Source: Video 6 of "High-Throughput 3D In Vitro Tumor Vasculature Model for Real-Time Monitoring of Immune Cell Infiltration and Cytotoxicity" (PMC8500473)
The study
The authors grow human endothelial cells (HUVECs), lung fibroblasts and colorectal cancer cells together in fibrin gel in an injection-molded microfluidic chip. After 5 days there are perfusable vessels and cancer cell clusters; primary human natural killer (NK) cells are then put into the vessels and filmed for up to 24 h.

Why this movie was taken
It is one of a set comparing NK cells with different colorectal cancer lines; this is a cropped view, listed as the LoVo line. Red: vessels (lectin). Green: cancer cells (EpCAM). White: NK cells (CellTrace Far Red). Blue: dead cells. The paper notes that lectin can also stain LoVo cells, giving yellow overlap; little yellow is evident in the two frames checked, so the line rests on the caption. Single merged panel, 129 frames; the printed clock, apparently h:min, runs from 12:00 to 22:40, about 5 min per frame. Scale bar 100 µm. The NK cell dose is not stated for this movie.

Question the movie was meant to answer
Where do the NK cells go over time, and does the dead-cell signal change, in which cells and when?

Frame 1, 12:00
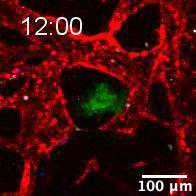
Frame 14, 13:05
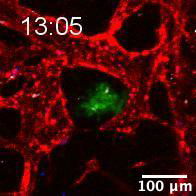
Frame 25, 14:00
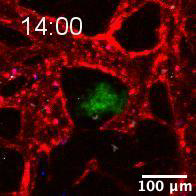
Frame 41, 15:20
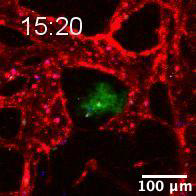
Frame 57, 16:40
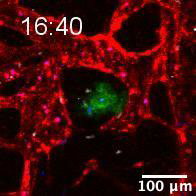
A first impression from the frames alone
The first new vascular deaths appear where NK signal has just arrived, about 1.5 h before any tumour death. Seen: a pair of NK bodies over this vessel moves toward the pocket wall between 12:50 and 13:10. By 13:30 a mixed NK/dead-cell signal lies at the wall, about 25 µm further along that path, and at 13:45 dead-cell signal remains there. The second new dead-cell site, deeper over the same vessel, also has NK signal beside it at 13:45. The notes treated vascular death as background and linked NK to one site only. Inference: NK cells may kill lectin-positive cells on the way to the tumour, or these NK cells may themselves die after transit. The sampled frames leave a 20 min gap in the track, so identity is inferred and chance overlap in a vessel with NK traffic is possible.

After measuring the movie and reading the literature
Killer cells near a minority of vessel deaths
Two vessel cells take up the dead-cell dye around 13:30 with killer cells passing nearby; across the whole recording killer cells are at dying vessel cells somewhat more often than chance (39 of 195 deaths against about 24 expected), but most deaths show no killer cell at the site in the preceding 20 minutes.

Whether NK cells kill vessel cells here cannot be tested: there is no NK-free chip, no z-stack and no second LoVo field, and the images are z-projections.

Seen at the named sites. Both of the two sites gain a sustained dead-cell signal, with onset at frames 18-19. One NK body overlaps the deep site in the frame of its step; at the wall site the nearest clear NK is about 30 um away. A faint dead spot drifts toward the deep site before the NK gets there. The NK pair cannot be followed beyond frames 14-15, and the white-red body at the pocket wall at 13:30 is about 90 um from the persistent blue, so the claimed track fails.

First? In the cropped movie these are the first two of 16 abrupt vascular events. Yet 3 of 7 other candidate sites cross their baseline earlier, if faintly, and the parent field (Video 5) has vascular dead spots throughout and a rise from about hour 8-9, after tumour dead signal elsewhere started to rise. The 1.4 h lead over tumour death holds for this pocket only.

Does NK presence go with vascular death? Yes, weakly. Of 195 vascular events in Video 5, 39 had an NK body within 7 um in the 20 min up to onset, against 12.5% at nearby vessel sites of matching redness and time (about 24; p<1/300). Earlier, at 25-45 min before, there was no excess at that distance (22/195, 11.3% vs 12.7%). This meets part of the first reader's proposed test. Against a simple killing story: 156 of 195 deaths have no NK at that range; the excess persists after death (31/195 vs 10.8%); at 11 um it is also present well before; and swapping onset times among low-traffic sites gives only p=0.07 (21/168 vs 9.0%). NK and deaths share a left-right gradient. Many settings were tried. The same kind of test gives a stronger signal for SW48 tumour deaths (18 of 42, 43% vs 21%).

What dies? Sites are redder than random vessel before onset, favouring lectin-positive cells, but an NK that lost its dye is not excluded.

Other lines. Vascular events are commoner in this LoVo field than in the single SW48 and HT29 fields, by 5-6 fold at the main threshold but only 1.5-1.8 fold at the loosest, so line is not established as the cause.

The paper says endothelial killing was barely observed; Video 5 shows more vascular dead signal than that. NK killing of HUVECs is known (PMC3002963). What is left is a modest, unreplicated association.

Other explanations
1) Chance/shared location only (about 20%): for, NK and death both vary from left to right (x: rho -0.46; NK traffic: rho 0.28), excess persists after death, swap test borderline; against, the locally matched excess at onset.
2) NK drawn to or lodged at already dying cells (about 15%): for, faint dead signal before NK at the deep site, post-death excess; against, excess already present in frames -4..-1 (35/195, 17.9% vs 10.2%). Order is limited by 5-min sampling and gradual onsets.
3) The dying bodies are NK cells that lost CellTrace (about 10%): for, the NK vanishes at the deep site as blue rises; against, red at sites already above random vessel before onset (median 136 vs 108, then 200). Not decisive: dead cells may take up lectin.
4) Display artefact: rejected for both sites (steps sustained over 1 h).

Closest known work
Nearest: PMC3002963 (passages opened): activated NK kill HUVECs in vitro, attributed to absent HLA-E. Same effector and target types; differs in activation, no tumour, no perfused network.
PMC6877588 (passages opened): primed allogeneic human NK damage primary endothelial cells by missing self; differs in transplant setting and impedance readout.
PMC8500473 (source, opened): same recordings, declares endothelial killing barely seen.
PMC9330888: search hit only, not opened.
Left as new: only the count and timing of vessel-cell deaths relative to NK in this one LoVo chip. Searches covered titles and abstracts only.

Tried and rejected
My first draft called the NK association largely chance; a locally matched null run afterwards went against that and the reading was changed. Threshold 25 gave the largest excess (100/210, 48% vs 21%) but dead-body colour bleed can inflate it, so it is not relied on. Crop alone is underpowered: 2/15 vs 1.7% (p=0.017) at 3 px but 1/13 vs 2.8% (p=0.29) at 5 px. Crop tumour deaths, n=5, showed no NK enrichment; HT29 tumour deaths, n=18, mixed; Video 5 tumour deaths, n=45, modest (60% vs 44%, p=0.003 swapped; p=0.07 vs earlier). Many radii, thresholds and windows were tried without correction. Early Video 3 counts are fading blue haze. One script gave no output.

